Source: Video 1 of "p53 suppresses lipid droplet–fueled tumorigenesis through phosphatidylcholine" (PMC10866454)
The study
The authors study how the tumour suppressor p53 and the making of phosphatidylcholine (the main phospholipid on the lipid droplet surface) relate to lipid droplets, fatty liver and liver tumours when choline is scarce. They use mice and human HepG2 liver cancer cells with p53 (p53+/+) or without it (p53–/–).

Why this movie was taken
It is one of a pair of time-lapse confocal movies, Supplemental Videos 1 and 2, that go with still images of HepG2 cells given oleate in choline-deprived conditions. One movie should be p53+/+ and the other p53–/–; the file does not say which genotype this is. Green is most likely BODIPY, a dye for neutral lipid that marks lipid droplets, as in the related still images; the grey background looks like transmitted light. Single panel, 96 frames. Time interval and scale are not given, and no clock or scale bar is seen in the frames supplied.

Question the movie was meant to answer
How do lipid droplets behave over time in a cell of this genotype, in their movement, number, size and contacts with one another?

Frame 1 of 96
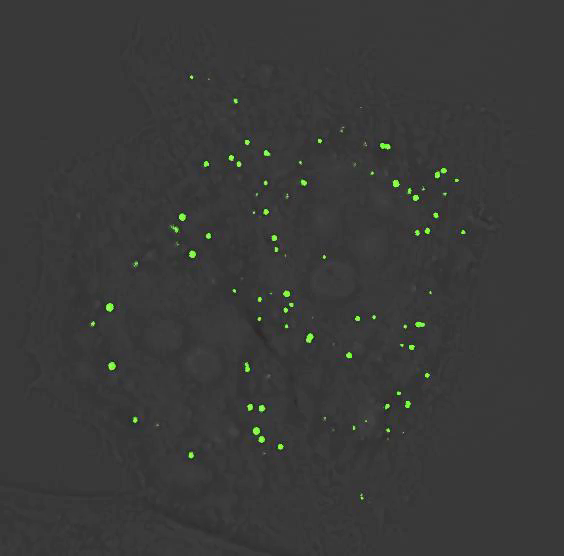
These HepG2 liver cancer cells are storing the oleate they were given as triglyceride, packed into lipid droplets. Enzymes in the ER membrane esterify the fatty acid, the neutral lipid buds into the cytosol, and a phospholipid monolayer, mainly phosphatidylcholine, coats each droplet. That coat lowers surface tension and keeps touching droplets separate. With little choline, the CDP-choline route slows, and a growing droplet may run short of coat; in other cells, such droplets coalesce into fewer, larger ones. Hepatocytes can also make phosphatidylcholine by methylating phosphatidylethanolamine. The movie asks how droplets behave with or without p53, but the genotype here is not stated.

At the start, what appear to be two flattened cells meet along a faint seam, each with a broad, smooth nuclear area holding rounded bodies, probably nucleoli. The presumed BODIPY signal marks several dozen small, mostly separate droplets, spread around the nuclei and along the cell border, with few near the thin outer edges. Their sizes vary modestly and none is giant, so storage is still divided among many small stores. A few pairs touch, including an elongated one near the seam; they could be docked, beginning to fuse, or merely overlapping, and one frame cannot tell.

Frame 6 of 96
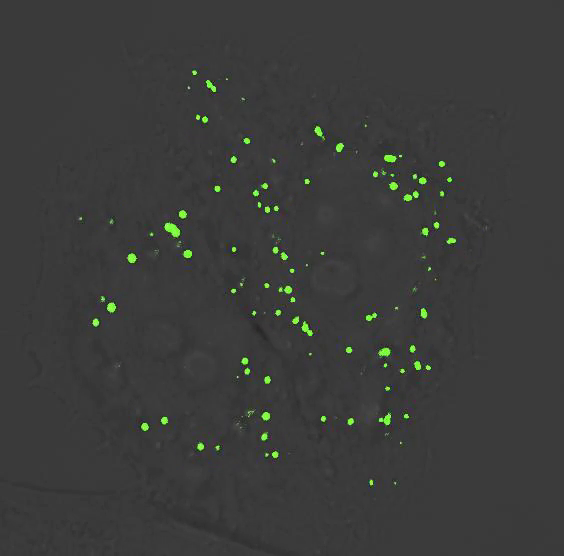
Both cells are moving their droplets around while the cell bodies and nuclei stay in place. Small droplets change position from frame to frame, most noticeably around the nucleus of the cell with the prominent nucleolus, whereas several larger ones in its neighbour barely shift. Microtubule motors could drive the movement, with ER or other contacts restraining some droplets, but neither is labelled.

Contact does not quickly end in fusion here. The elongated group near the seam stretches into a short chain, compacts and spreads again, as expected of coated droplets that dock and slide. The pair at the far border of the other nucleus stays joined without clearly rounding up. In the neighbouring cell, a faint, irregular spot becomes a bright, persistent doublet, either by docking or by entering focus.

More droplets are visible now, after a dip midway. Movement through the thin focal plane could explain this, so it is not yet evidence of new droplet formation.

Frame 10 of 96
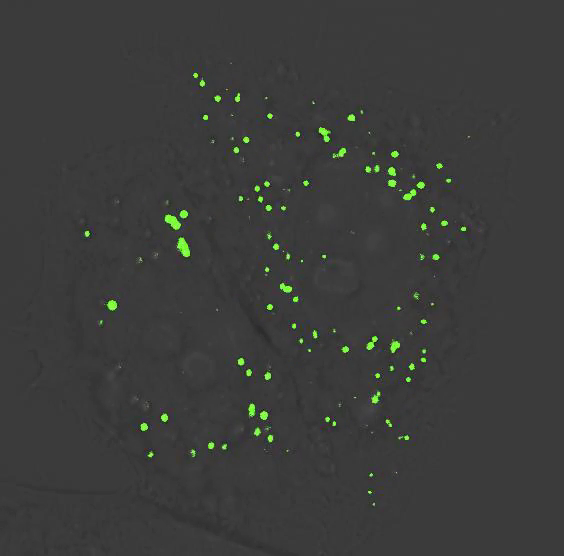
The droplets keep meeting and parting, and most of these contacts do not end in fusion. Beside the seam, the clustered droplets pair up, pack into a compact body and then break into several small, separate ones, so that group was docked or overlapping rather than merged. The elongated body at the far upper edge of the same nucleus also opens into two lobes and no longer appears as one unit. Intact phospholipid coats would allow this, although the coat itself is not labelled.

The neighbouring cell has the strongest candidate for fusion. A single large droplet beside the persistent doublet gains a partner, briefly bridges to the doublet, then separates from it as a two-lobed body that becomes stouter. It has not become round, so tight docking remains possible, and the faint signal beside it earlier suggests the partner rose into focus. Another large droplet in this cell vanishes, probably by leaving the focal plane. Visible droplet number rises and falls without a trend, so neither net storage nor consumption is evident.

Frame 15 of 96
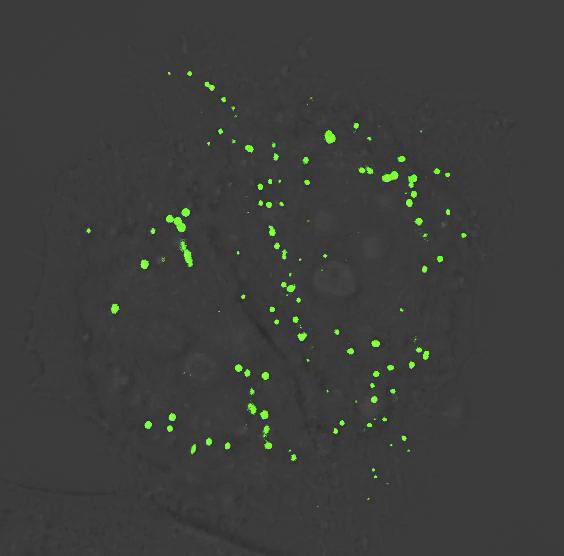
The droplets are still docking more often than they merge, and the fusion candidate in the neighbouring cell now looks weaker. Instead of rounding up, its stout two-lobed body separates into lobes and stretches into a thin, partly faded strand, so it was probably several docked droplets. The doublet beside it opens into a short chain of distinct droplets.

In the cell with the prominent nucleolus, two droplets at the upper nuclear edge come together, swing from end-on to side by side, and stay visibly two-lobed, as expected if their coats hold. A nearby lobed cluster behaves differently: it compacts into one larger, nearly smooth body. This is now the best candidate for fusion, but tight packing would look similar and it must keep its shape.

Small droplets also line up in files toward the cell's outer corner, perhaps along microtubules. Droplet number shows no clear trend.

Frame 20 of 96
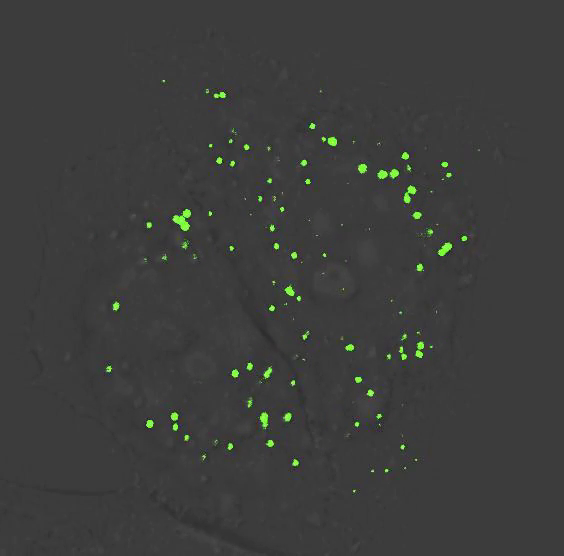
The droplets still part after docking, and the best fusion candidate now fails the test set earlier: the compact body at the upper nuclear edge becomes lobed again and leaves a smaller droplet with a little one beside it. It was therefore probably a tight cluster. The large two-lobed pair nearby also opens into two distinct, rounded droplets, as expected if each kept its coat.

One replacement candidate appears next to that pair. Two small droplets tilt together, then become a single round body, larger than either and still round one frame later. Fusion would produce this, but so could one droplet lying over the other. Along the far side of the nucleus, other droplets converge into an elongated body that has not rounded up.

The file toward the outer corner shortens and its end draws inward, perhaps by dynein-driven transport. In the neighbouring cell, the stretched strand and a large droplet fade, more likely by leaving focus than by rapid lipolysis, while the lobed cluster persists.

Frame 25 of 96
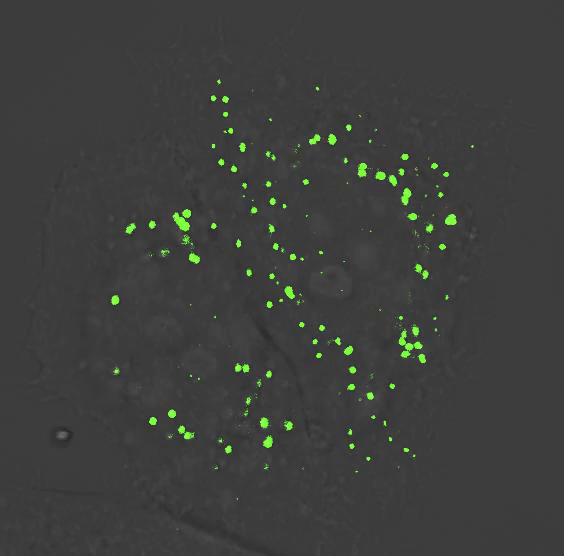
The droplets keep gathering faster than they merge. The previous fusion candidate, beside the large pair at the upper nuclear edge, opens into two stacked lobes, so it was probably one droplet lying over another. The pair itself remains two separate droplets.

The elongated body on the far side of that nucleus is now the leading candidate: it seems to move up along the nuclear margin, becomes compact almost at once, and stays so for several frames. Fusion could round it up, but so could rotation of a docked pair, and its outline is still slightly angular.

Below it, scattered small droplets crowd into a tight cluster yet remain distinguishable, as expected if their coats hold. Motors and droplet tethers could gather them. Files also lengthen along the cell border and toward the upper edge.

In the neighbouring cell, the lobed cluster persists and bodies that had faded reappear nearby, supporting focal drift rather than lipolysis. More droplets are visible overall, but that same drift could explain the rise.

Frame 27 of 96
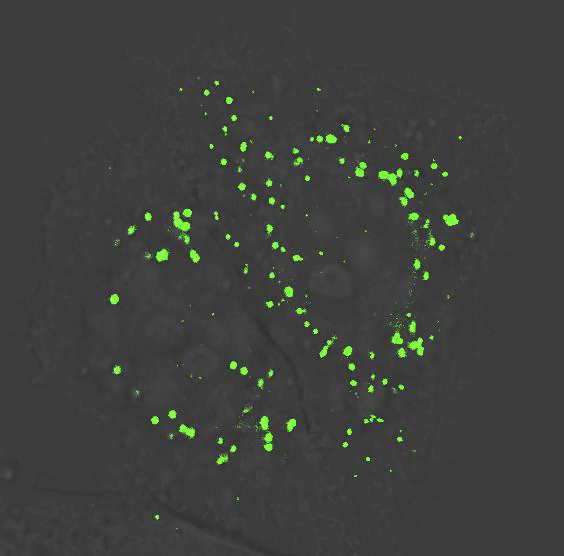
The droplets are still changing docking partners quickly, and the leading fusion candidate has weakened. The compact body on the far side of the nucleus has a small droplet beside it one frame later and is now plainly lobed, as expected of docked droplets that have not merged.

At the upper nuclear edge, the large pair closes up again and a third droplet joins it, while the stacked pair next to it separates into two bodies, supporting overlap rather than fusion. The crowded cluster below packs tighter, then regroups into several lobed clumps. Attraction through tethers, opposed by motor pulling, could produce this, but neither is labelled.

Near the seam, an elongated droplet gains a small neighbour, then looks shorter and rounder while a small droplet appears farther along; separation fits better than fusion.

In the neighbouring cell, two droplets join into an elongated, unrounded body. A large droplet brightens abruptly where only a faint spot lay, so it probably rose into focus rather than grew.

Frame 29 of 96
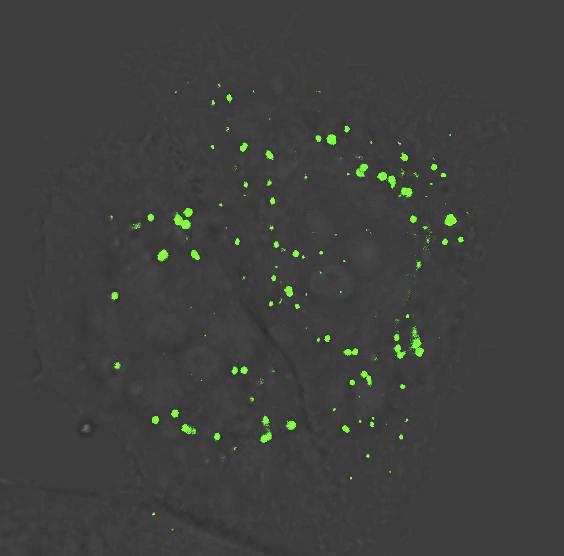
The droplets remain docked rather than clearly merging, and many leave view together. Small droplets thin out in both cells, along the border and around both nuclei, and in the neighbouring cell a large droplet breaks into a faint smear, then returns round one frame later. Lipolysis could not empty and refill it so fast, so a shift in the focal plane is the likelier cause and the fall in number says little about storage.

The crowd at the lower far side of the prominent-nucleolus nucleus resolves into two short columns, with lobes still distinguishable. Near the seam, the elongated body breaks into separate small droplets, strengthening the case for docking.

Three fusion candidates stand out. At the upper nuclear edge, the stacked bodies close into one broad, squarish body. Toward the cell's outer side, the large irregular droplet becomes smoother and rounder, as surface tension would produce after merging, though rotation or focus could do the same. In the neighbour's cluster, the end droplet of a chain of three dwindles to a pointed tail against the next one, either merging with it or slipping out of focus, while the separate droplet beside the chain keeps its size.

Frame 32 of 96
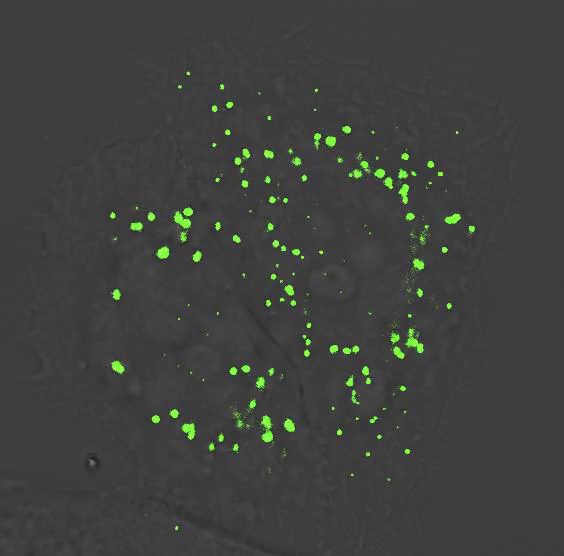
The droplets still come apart after apparent merging, and both fusion candidates in the prominent-nucleolus cell now fail. The broad body at the upper nuclear edge becomes an elongated, lobed column. The smooth body toward the cell's outer side tilts, then opens into two joined lobes, so both were probably docked or stacked droplets. In the neighbouring cell, the round droplet by the seam briefly shows two lobes before becoming oval, which warns that a round outline alone does not prove fusion. That cell's cluster keeps its candidate open: the tail shrinks to a nub, leaving a two-lobed body beside a separate round droplet, and fusion and loss of focus still look alike.

Below the prominent-nucleolus nucleus, a touching pair separates so that three droplets stand evenly spaced, then closes again: reversible contact, as expected if their coats hold. A short file of small droplets also builds up along the nuclear margin beside the seam, possibly guided by microtubules.

By the last frame, droplets brighten or reappear together in both cells, several where faint smears lay. That supports the focal-shift explanation rather than rapid triglyceride synthesis.

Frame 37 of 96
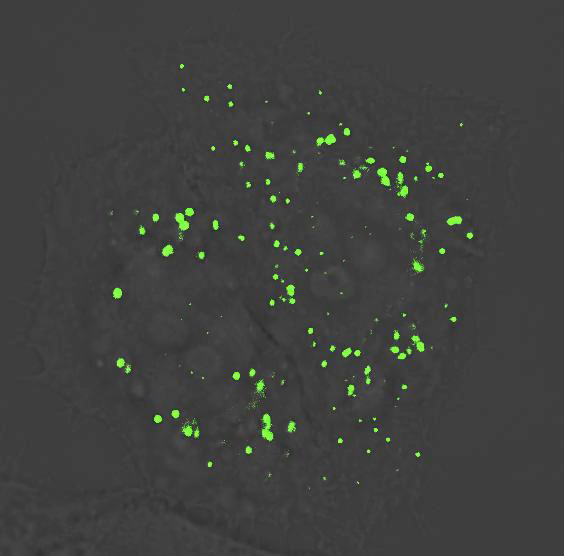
The droplets keep regrouping without clearly merging, and apparent single bodies again prove divisible. At the neighbouring cell's outer edge, a large oval droplet lengthens and then has a small companion just beside it, while the compact lobed body farther along that edge opens into two. Both fit docked droplets parting better than fission, since a lipid core under surface tension does not readily divide.

In the cell with the prominent nucleolus, the crowded group at the lower far side loosens into about six distinct droplets. The file along the seam-side margin tightens, then spreads, and its lowest member seems to move toward the row beneath the nucleus. That row spaces evenly, bunches, then leaves an elongated body between smaller droplets, probably another docked pair.

Some contacts last: the two-lobed body toward the outer side and the neighbour's three-lobed cluster stay joined without rounding up. Tethering could hold them while their coats prevent mixing. Visible number shows no clear trend.

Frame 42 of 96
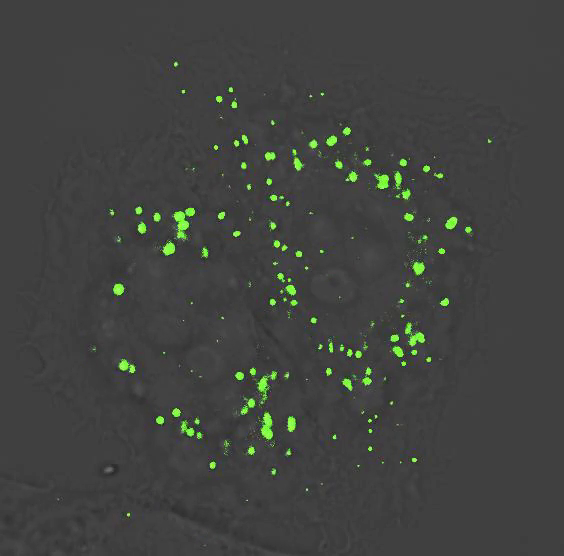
The droplets keep sorting themselves into new groups while their lipid stores mostly stay separate. In the row beneath the prominent-nucleolus nucleus, the elongated body breaks into small droplets that spread into a nearly even file, supporting the earlier reading of a docked pair. Motors pulling along a shared track could space them this way. At the upper nuclear edge, another touching pair also parts.

The best new fusion candidate lies near this cell's outer side: two small droplets come side by side, then become one larger, stout body that stays single for three frames. Coat shortage could permit this, but overlap looks the same. The long-lasting two-lobed body nearby tilts and becomes a smoother oval, as either fusion or rotation could produce.

In the neighbouring cell, the three-lobed cluster persists and a droplet brightens beneath it, nearly bridging to the large droplet. The body at that cell's lower outer edge loosens into several small droplets, so it was probably an aggregate.

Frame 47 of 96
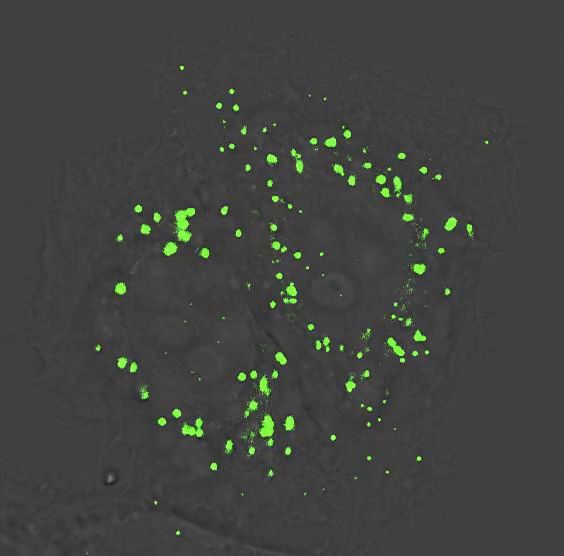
The droplets keep exchanging partners, and most apparent mergers still prove reversible. The best fusion candidate, the stout body near the prominent-nucleolus cell's outer side, narrows to a wedge and then to one small droplet. Merged lipid should keep its volume, so one droplet had probably lain over the other and then left focus. At the upper outer edge of that cell's nucleus, a broad body opens into two distinct droplets. Below the nucleus, three separate droplets give way to one stout body, but it becomes two-lobed a frame later and then loosens, so docking or overlap fits better than fusion. The single body on the outer nuclear margin and the smooth oval beyond it hold their shapes, leaving both unresolved.

The file beneath the nucleus spaces evenly, then partly gathers into a tight trio at its seam-side end, possibly by motor transport. In the neighbouring cell, the outer-edge doublet parts while the loosened droplets below it pack into a chain. Its three-lobed cluster gains a fourth lobe without rounding up.

A large two-lobed body appears abruptly beside the seam and persists; it probably entered focus. Small droplets dim together midway and soon return, again suggesting focal drift rather than lipolysis.

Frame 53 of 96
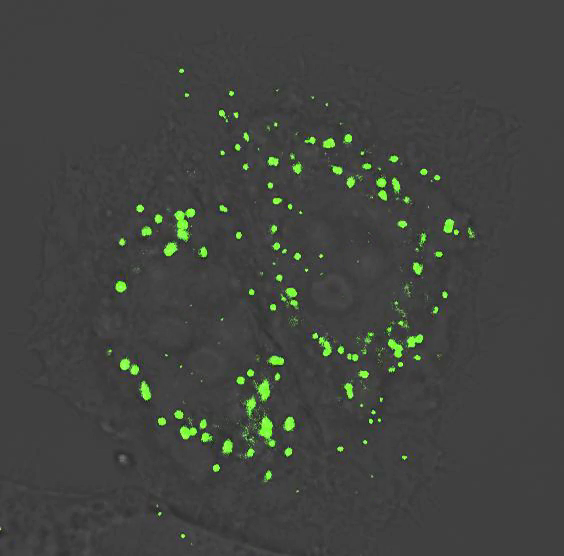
The droplets are still docking, parting and docking again without clearly merging. The clearest case lies below the prominent-nucleolus nucleus, where a lobed body splits into two droplets, which draw fully apart and then rejoin as an elongated pair. Coats that resist mixing would allow such repeated contact. Nearby, the trio at the seam-side end of the file packs into one short body, then becomes a lobed column, while an angular body on the far side opens into two round droplets.

The smooth oval toward the outer side now looks blocky, with a small companion beside it, which weakens the case for fusion. The single body on the outer nuclear margin stays single but irregular, so it remains unresolved.

In the neighbouring cell, the seam-side pair swings as a unit and stays two-lobed, perhaps held by a tether. Its four-lobed cluster keeps distinct lobes, and the chain below loosens. A faint smear at the outer edge becomes a bright, elongated body, probably by entering focus. Droplet size and number show no clear trend.

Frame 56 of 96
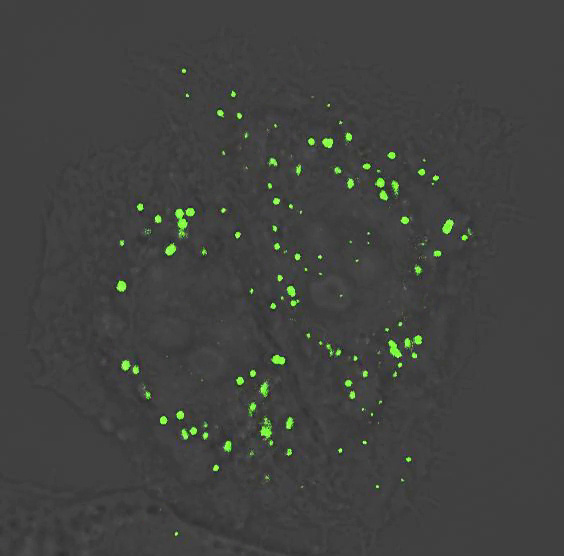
The droplets keep parting after contact, while a focal shift again hides part of the store. Below the prominent-nucleolus nucleus, the rejoined pair opens into two separate droplets, now its second parting. The lobed column at the seam-side end of the file unpacks into a string of small droplets along the nuclear margin, so it was a docked group, perhaps pulled out along a microtubule. In the neighbouring cell, two droplets at the lower edge bridge for about two frames, then separate. Coats that still resist mixing would explain all three.

Some contacts last: the seam-side pair stays two-lobed, and three lobes of the neighbour's cluster remain distinct as the fourth fades. The blocky body toward the outer side looks more like an elongated oval, with its companion farther away, so fusion there remains unresolved.

By the last frame, many droplets have dimmed or shrunk together while small ones appear over the prominent-nucleolus nucleus. That combination fits a changed focal plane better than lipolysis.

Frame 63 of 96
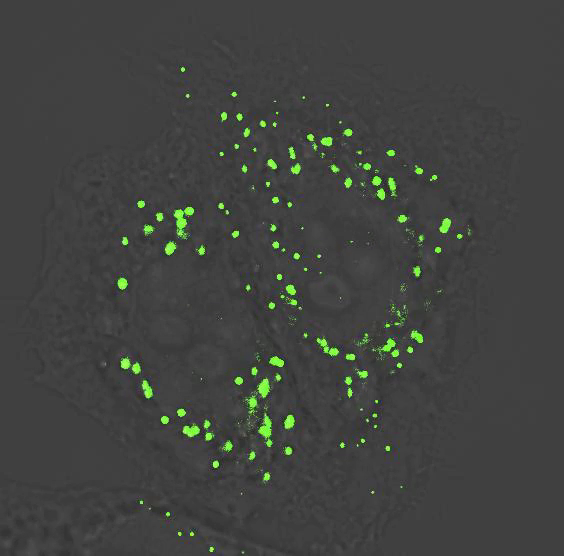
The droplets continue a slowing that began early in the movie, and they now largely hold their places and partners: the typical step between frames is about a third of that in the first ten frames. The lobed cluster in the neighbouring cell and the seam-side pair keep distinct lobes, and the file beneath the prominent-nucleolus nucleus packs slightly tighter as a chain of small droplets. Contacts with the ER or other organelles could anchor them, with little motor pulling, but neither is labelled.

The main regrouping is at the far side of that nucleus, where an elongated body becomes a looser group while two nearby droplets close into one lobed body. At the neighbouring cell's lower edge, two droplets also touch and form a joined but still lobed body. Docking fits both better than fusion.

Deep bodies in the neighbouring cell swell, shrink and swell again within a few frames, too reversibly for lipid synthesis or lipolysis, so focus is the likelier cause. Small droplets also come into view along the margin of a third cell, probably by moving or entering focus.

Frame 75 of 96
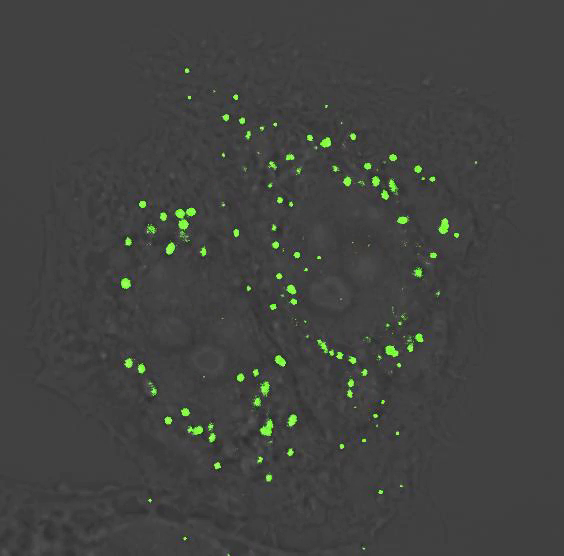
The droplets keep their neighbourhoods and mostly their partners, extending the quiet stretch, as if tethers outweigh motor pulling. The main loosening is in the file beneath the prominent-nucleolus nucleus: its packed chain holds, then opens by the last frame into a row of small droplets, so their lipid stores had stayed separate.

The neighbouring cell's cluster briefly blends into a thick column, then shows three distinct lobes again, showing how blur can mimic fusion. The long oval toward the other cell's outer side now looks two-lobed, which weakens fusion there. The seam-side pair ends as a smoother, tilted oval; rotation could do this, so it remains unresolved.

Bodies across both cells swell and shrink together before many dim. A nucleolar ring sharpens in the neighbouring cell over the same interval, supporting a focal shift rather than lipolysis. The third cell's fewer visible droplets may share that cause.

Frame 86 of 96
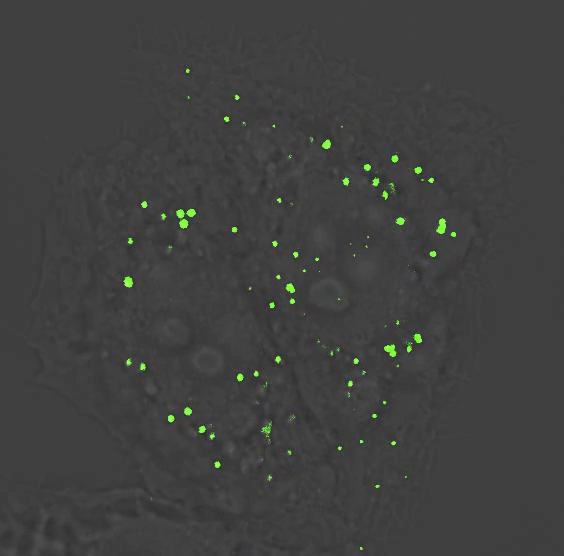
The cells keep their droplets nearly in place while much of the store leaves view. After a slight swelling of some deep bodies, droplets shrink and dim, mostly in the second half of the interval. Loss is patchy: the file beneath the prominent-nucleolus nucleus and the neighbour's deep bodies fade, while other droplets stay bright. Pale bodies remain in transmitted light where some signal disappears, and a second nucleolar ring sharpens, so focal drift is again likelier than lipolysis; bleaching may add to it.

That thinner view shows that contacts kept lipid stores apart. Three touching droplets at the neighbour's upper nuclear edge are each round, as intact coats would allow. The long oval toward the other cell's outer side is clearly two stacked lobes, further weakening fusion there, and the body at the lower far side of that nucleus becomes lobed. The seam-side pair turns into one small, round droplet, but fusion should conserve volume, so one partner probably left focus.

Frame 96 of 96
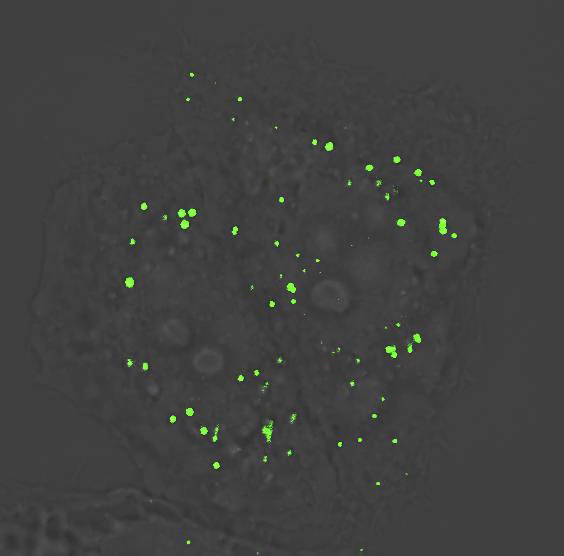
The droplets finish the movie still separate and nearly in place, with reversible contacts rather than clear fusion. The seam-side pair, which had seemed to become one small round droplet, shows two lobes again, confirming that a partner had only left view. The neighbour's three touching droplets stay round and nearly equal in size, and the long oval in the other cell keeps its two lobes. Coats sufficient to resist mixing would explain this persistence.

Many droplets brighten by mid-interval and then dim again, including the file beneath the prominent-nucleolus nucleus, so focus remains likelier than rapid triglyceride synthesis or lipolysis. The neighbour's deep body returns as a larger, ragged patch, probably a cluster crossing the focal plane.

Overall, these cells rearranged their droplets most actively at first, then slowed steadily, the typical step between frames falling about fourfold. Growth and coalescence are not evident: six single droplets that stayed in focus end within about 12% of their mid-movie area. Tethering or reduced motor activity could underlie the slowing. Droplet stability alone cannot reveal the p53 genotype; that needs the paired movie and measurements of phosphatidylcholine.

